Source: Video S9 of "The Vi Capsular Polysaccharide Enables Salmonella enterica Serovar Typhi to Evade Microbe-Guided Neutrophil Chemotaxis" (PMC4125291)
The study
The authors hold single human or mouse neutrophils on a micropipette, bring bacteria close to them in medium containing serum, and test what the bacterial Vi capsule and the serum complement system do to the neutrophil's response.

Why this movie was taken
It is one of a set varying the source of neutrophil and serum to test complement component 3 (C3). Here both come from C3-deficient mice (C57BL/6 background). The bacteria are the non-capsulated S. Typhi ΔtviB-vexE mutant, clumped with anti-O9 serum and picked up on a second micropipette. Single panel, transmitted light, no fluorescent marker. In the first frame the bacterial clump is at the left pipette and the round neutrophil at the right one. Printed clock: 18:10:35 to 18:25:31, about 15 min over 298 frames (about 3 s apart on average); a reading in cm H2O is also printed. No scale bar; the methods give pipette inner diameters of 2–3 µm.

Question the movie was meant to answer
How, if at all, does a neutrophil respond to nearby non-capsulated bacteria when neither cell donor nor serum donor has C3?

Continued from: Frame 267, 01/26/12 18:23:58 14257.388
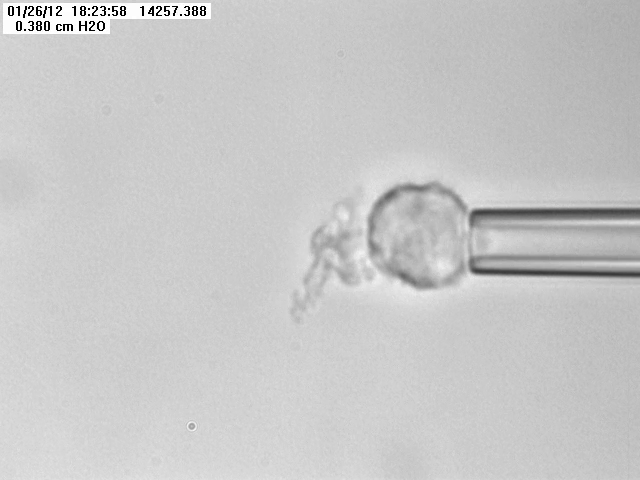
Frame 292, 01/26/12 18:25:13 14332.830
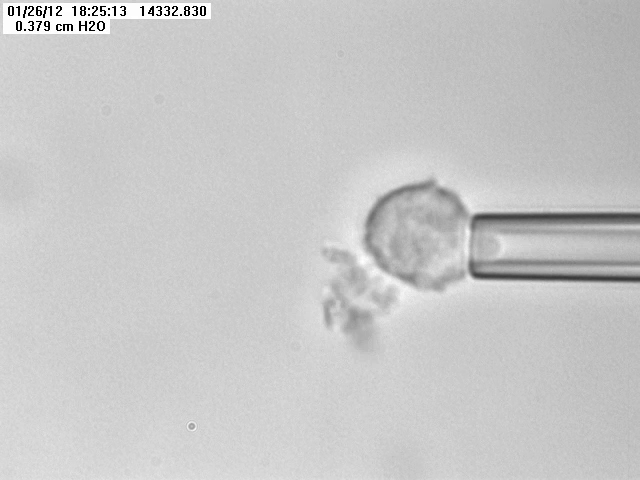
The neutrophil still makes no phagocytic cup or pseudopod toward the bacteria, and its clearest outgrowth lies on the opposite side. The small bump on its upper side sharpens into a peaked nub by about 18:24:34 and persists, so part of its earlier crispness probably was real growth as well as focus. It is probably a small actin-supported ruffle, pointing away from the clump.

The clump, meanwhile, turns and moves from the free end to the lower flank, remaining close to the cell. The nub barely shifts, so the cell as a whole no longer rolls with the bacteria as it did around 18:23:20. Some folds at the free end do shift the same way as the clump, so the nearest membrane may be dragged along, but reshaping or refocusing of that flank could look alike. Firm adhesion now looks less likely, though a weak tether, sliding contact or passive settling all remain possible. The flank facing the bacteria flattens, but without wrapping.

The tongue in the pipette seems to lengthen slightly at steady pressure, perhaps through slight cortical relaxation or reseating, though better focus exaggerates it. Uptake without C3 remains undemonstrated.

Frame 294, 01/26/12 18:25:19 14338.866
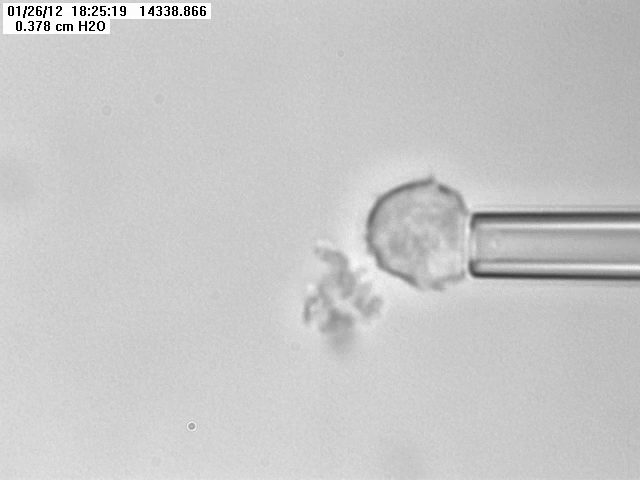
The neutrophil lets the bacteria move away without following or visibly holding them, so any attachment was weak or has ended. At 18:25:16 the nearest bacteria still reach the cell's lower edge in projection. Over the next three seconds the whole clump shifts outward by roughly a tenth to a sixth of a cell diameter and opens a clear gap. The cell and its pipette barely move, no stretched membrane links cell to clump, and the bacteria stay cross-linked. Local flow or passive drift probably carried them, though a thin tether or contact at another depth cannot be excluded.

The flank that faced them stays flattened, with rough points nearby, so gentle compression alone does not explain its shape. Slow recovery or continuing weak cortical contraction could. The nub on the upper side also persists, still pointing away from the bacteria. No pseudopod or cup forms. The tongue looks shorter at steady pressure, but focus changes make that unreliable.

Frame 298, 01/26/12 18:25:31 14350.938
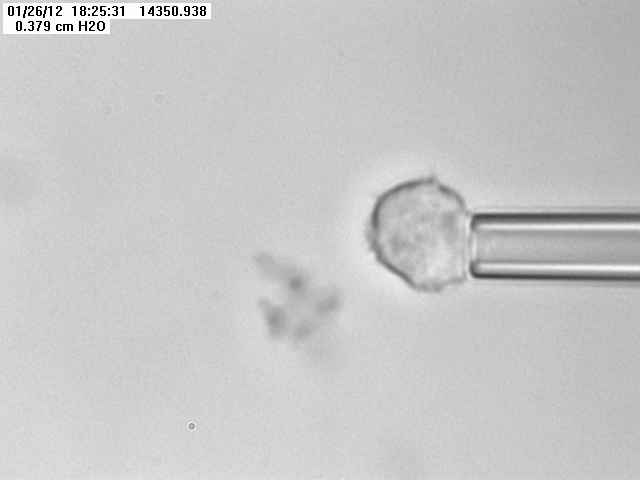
The neutrophil ends the experiment without capturing or pursuing the bacteria. The clump moves steadily outward by about 0.4 of a cell diameter in 12 seconds, leaving a gap of roughly half a diameter, while the cell and its pipette stay almost still. The clump keeps its branched arrangement as it blurs out of focus, so it is probably drifting or sinking in local flow. With no visible recoil or stretched membrane, lasting Fc-receptor adhesion looks unlikely.

The flank that faced the clump stays flat and the upper nub persists. A faint fringe roughens the free end but does not advance, so weak, scattered cortical activity continues at steady pressure.

Across 15 minutes, this cell made no sustained pseudopod or cup from several directions, or at apparent contact. That fits too little C5a and opsonin without C3. This cell was never itself shown able to respond, but in the companion Video S10 a C3-deficient neutrophil given wild-type serum pushes large pseudopods toward the same kind of clump in successive positions. Lack of C3 in the cell therefore does not by itself prevent the response, which points to the serum. Single cells still cannot settle it.

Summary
Neutrophils detect soluble attractants through surface receptors and push actin-driven pseudopods toward the source. Complement normally supplies one attractant, C5a, and coats bacteria with C3 fragments that aid adhesion and uptake. Here C3 is missing from both cell and serum donors, which should largely block those routes.

The neutrophil begins smooth and round at 18:10:35. It stays unpolarised as the bacteria are brought from about two cell diameters away to two-thirds (18:13:51–18:15:49), while the tongue in its pipette slowly lengthens and shortens by about a tenth of a diameter. From about 18:16:16 its cortex makes small, transient points and dents. With bacteria beneath its lower flank (18:17:43–18:20:35) it forms facets but no pseudopod, and it rounds up by 18:21:00 after they are moved away.

The bacteria reach apparent contact by 18:21:27 and are released by 18:22:42. From 18:23:03 to about 18:23:40 cell surface and clump turn together by roughly 25–30 degrees, as if loosely attached. The clump then moves on toward the lower flank and leaves after 18:25:16. The neutrophil neither wraps nor follows it, ending scalloped, with a nub pointing away from the bacteria. Suction stays near 0.38 cm H2O throughout.

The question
This neutrophil shows no directed response: it makes no sustained pseudopod toward the bacteria and no visible phagocytic cup at apparent contact. It does show weak, scattered cortical activity. The best evidence at a distance is 18:13:51–18:15:49 and 18:17:43–18:20:35, waits of about two to three minutes from two directions. For apparent contact it is 18:21:27–18:25:16, though overlap at different depths leaves true contact unproven.

The movie answers what this cell did fairly clearly; the cause needs its companions. A C3-deficient neutrophil in wild-type serum (Video S10) repeatedly pushes large pseudopods toward the clump, so serum C3 is probably what this cell lacked. A wild-type BALB/c cell (Video S12) also does so, whereas a C5aR-deficient one (Video S13) stays round at a distance, which fits C5a as the distant signal. Human neutrophils likewise lost chemotaxis toward zymosan when heat treatment stopped serum C3b deposition (PMC3551912). The comparison has limits: the Video S10 cell was already ruffled when its clump arrived and was filmed on another day, and each movie shows one cell.

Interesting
1. The neutrophil's surface roughens over 15 minutes, from smooth at 18:10:35 to scalloped with a nub at 18:25:31. This could be slow priming by holding, spontaneous actin activity or unpolarised sensing of bacterial products. The C5aR-deficient cell of Video S13 was still fairly smooth after about 15 minutes of holding, so holding alone need not cause it. The roughening is fairly certain, its cause is not. Test cells held without bacteria, with an actin reporter or latrunculin.

2. Cell and clump turn together (18:23:03–18:23:40), yet no uptake follows. Anti-O9 may hold bacteria loosely through Fc receptors without enough signal to engulf, or flow may have turned both. Time may also be short: in Video S13, with C3 in the serum, wrapping begins only about two and a half minutes after release, close to the whole free time here. The shared turning is fairly certain, attachment only moderately so. Test with three-dimensional membrane imaging, longer contact, antibody titration, Fc-receptor blockade and restored C3.

3. The blunt lower point, present near bacteria at 18:20:26, fades by 18:21:00 after they leave. It might be a subthreshold response to formyl peptides, but similar activity came and went independently, so confidence is low. Test by repeated approach and withdrawal, with formyl-peptide-receptor blockade, then offer C5a from a pipette to check competence.

